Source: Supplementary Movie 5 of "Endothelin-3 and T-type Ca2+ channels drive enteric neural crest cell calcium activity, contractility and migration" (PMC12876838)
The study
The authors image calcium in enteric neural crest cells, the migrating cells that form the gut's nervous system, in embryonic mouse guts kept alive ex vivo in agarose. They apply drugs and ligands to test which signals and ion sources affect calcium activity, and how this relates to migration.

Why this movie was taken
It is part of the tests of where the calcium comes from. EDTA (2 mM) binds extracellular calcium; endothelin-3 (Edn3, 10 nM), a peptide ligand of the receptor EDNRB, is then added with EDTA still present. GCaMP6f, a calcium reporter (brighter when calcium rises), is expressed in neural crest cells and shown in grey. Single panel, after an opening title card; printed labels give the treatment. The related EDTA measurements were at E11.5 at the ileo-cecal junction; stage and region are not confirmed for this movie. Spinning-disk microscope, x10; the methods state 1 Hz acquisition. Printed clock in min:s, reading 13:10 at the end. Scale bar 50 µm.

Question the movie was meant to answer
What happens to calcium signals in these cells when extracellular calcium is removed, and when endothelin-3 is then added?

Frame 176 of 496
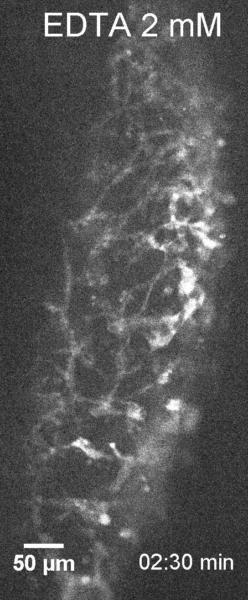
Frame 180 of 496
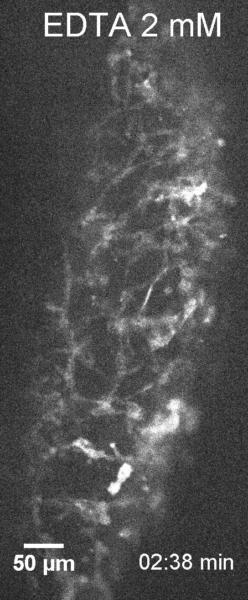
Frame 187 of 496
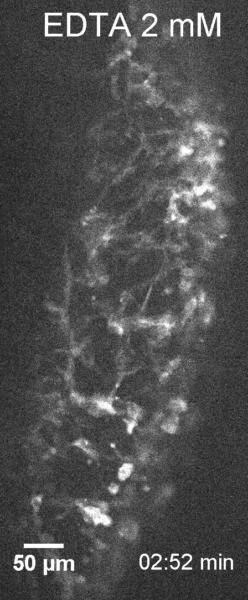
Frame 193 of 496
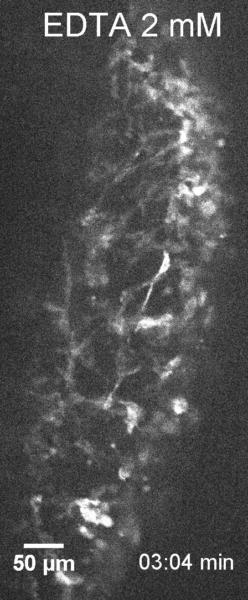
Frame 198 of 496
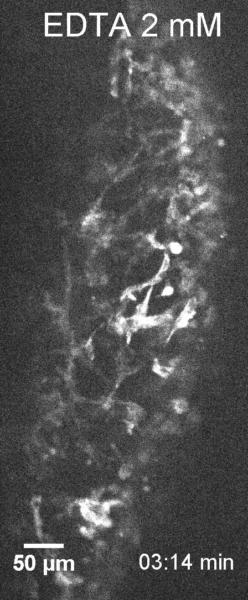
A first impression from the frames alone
Calcium removal excites the crest-cell network before silencing it. Seen: for about 80 s under the EDTA label more of the network is lit than in control, and activity appears to pass between touching cells. It then declines to near silence by about 05:56. A simple need for calcium entry predicts only a fall. Known: low divalents can depolarise cells by reducing surface-charge screening and can open connexin hemichannels, and calcium-sensing receptors also respond to external calcium. Inference: partly lowered calcium raises excitability or ATP release while stores are still full, and deeper removal then stops firing. Handling is a rival cause because the burst begins at a break in the recording.

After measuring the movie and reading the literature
Gut crest cells flash more before EDTA silence
In one embryonic mouse gut, calcium flashes spread through more of the migrating nerve-precursor network for about two minutes after the EDTA label appeared, moving from one side to the other, and near silence followed in the same order; whether the loss of calcium or the handling caused the rise is untested.

Two limits come first. This is one gut with no vehicle addition, and the recording is cut exactly at the EDTA label. The nearest handling check, a break in Movie 4, shows a short rise of similar size, from 90 to 234 events/min. So the cause of the rise is untested.

Enteric neural crest cells flicker with calcium as they colonise the gut. The authors remove external calcium with EDTA and report that the flicker stops. It does, but in this movie it first increases. In the 80 s after the label the active share of the network rose from 3.7% to 11.5%; 40 of 40 frames exceeded the control maximum. At stricter thresholds the ranges overlap, though the means still rise. Events rose 2.5 to 2.9 fold, but only 1.1 to 1.6 fold on a grid like the authors'. About 429 of 1163 blocks joined in, against about 180 in control windows of similar length. Transients kept their size and length. By about 220 s almost nothing was left.

The most telling feature is spatial. Excitation moved from right to left at about 2 um/s, and silence followed in the same order (49 and 48 tiles). Control shows no right-to-left order. Endothelin-3, added later, also acted from right to left. The simplest reading is that solutes arrive from the right and each zone passes through partly lowered calcium before deep loss. That is inference: external calcium was not measured, the right side may simply respond more, and it was already lively before the label. A second peak on the left also complicates a single front.

Handling stays a serious rival, since drugs are mixed in with a pipette. Against it, the leftmost band stayed quiet for the first 20 s and activity crossed the gut for over two minutes, while the main Movie 4 rise was brief and in one cell group. A slow wave of released substances could still mimic this.

The first reader's mechanisms are untested. Neighbouring flashes cluster in time, but also in control, so passage between cells is not shown.

The paper states only cessation and plots about -100% for six guts. Its vehicle data start at 5 min, and its traces surround endothelin-3, not EDTA. The nearest opened paper, PMC11204158, reviews hemichannels opened by low calcium. What is left as new is the rise-then-silence order in enteric crest, in one gut.

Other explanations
1) Handling: mixing or the recording gap triggers flashes, and EDTA merely ends them. About 33%. For: burst begins at a cut; 1 mL pipette mixing; in Movie 4 a background step at frame 241 is followed, under the CONTROL label, by 90 to 234 events/min (x2.6) for about 34 s, then 72, as large a fold as in the EDTA movie. When BQ788 was really added there is unknown. Against: in the EDTA movie the leftmost band starts only after 20-60 s and activity lasts over 150 s across bands, whereas Movie 4's strongest rise is brief and in one cell group. A slow wave of substances released by handling could still move inward. 
2) Network propagation from a hot edge rather than an arriving chemical. About 6%: silencing and Edn3 share the order, which favours arrival from that side, but does not prove it. 
3) Spontaneous fluctuation: about 5%. Control is only 150 s, and was lively on the right just before the label; but it shows no right-to-left order and no such sustained level at threshold 20. 
4) Other effects of the EDTA stock (pH, osmolarity): about 5%; pH and salt form are not given in the text read. 
5) Drift, focus or display artefact: about 1% (shift 0.9 px; background subtracted).

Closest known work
Nearest opened paper on the principle: PMC11204158 (opened, passages), a review: lowering external calcium opens several connexin hemichannels, and ATP released through them can drive calcium oscillations and waves. Same trigger and a candidate mechanism; the passages read do not treat enteric crest cells or a rise followed by silence. 
Source PMC12876838 (opened): same movie, reports only cessation. 
PMC11363105 (opened by word search): GCaMP6f in the same lineage; no match for EDTA, EGTA or calcium-free. 
Not opened, abstract openings only: PMC8163501 (cortical neurons depolarise and fire more in low-divalent solution); PMC12417878 (bladder cells, hemichannel ATP release on calcium depletion); PMC5640625 (mechanically induced astrocyte waves, relevant to handling). 
Left as new: the rise-then-silence order, and its right-to-left passage, in enteric neural crest in one gut. Seven searches found no report of it. Older glial work on low-calcium-induced release is recalled from memory, was not found, and is only a lead.

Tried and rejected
Focus or drift at the cut: 0.9 px, not the cause. Brightness step at 176: background-subtracted; later steps at 287 and 347 bring no events, but EDTA was already present, so they do not clear handling. Threshold or baseline choice: mean order holds for three thresholds and two baselines, but ranges overlap at the higher thresholds. Longer or larger transients: not found. Cell-to-cell passage special to EDTA: not shown, control clusters too. Sweep as a fixed habit of the gut: no right-to-left order in control (+0.47, -0.10, -0.02). Sweep along the gut axis: weak, rho -0.29. SAK3 part of Movie 6 as handling control: first-frames rise is mostly the background step at the lowest threshold, and the delay after addition is unknown. Movie 4 as handling control: came out partly against the EDTA reading. Positive controls: the measure recovers the Edn3 response and the ATP response in Movie 8.

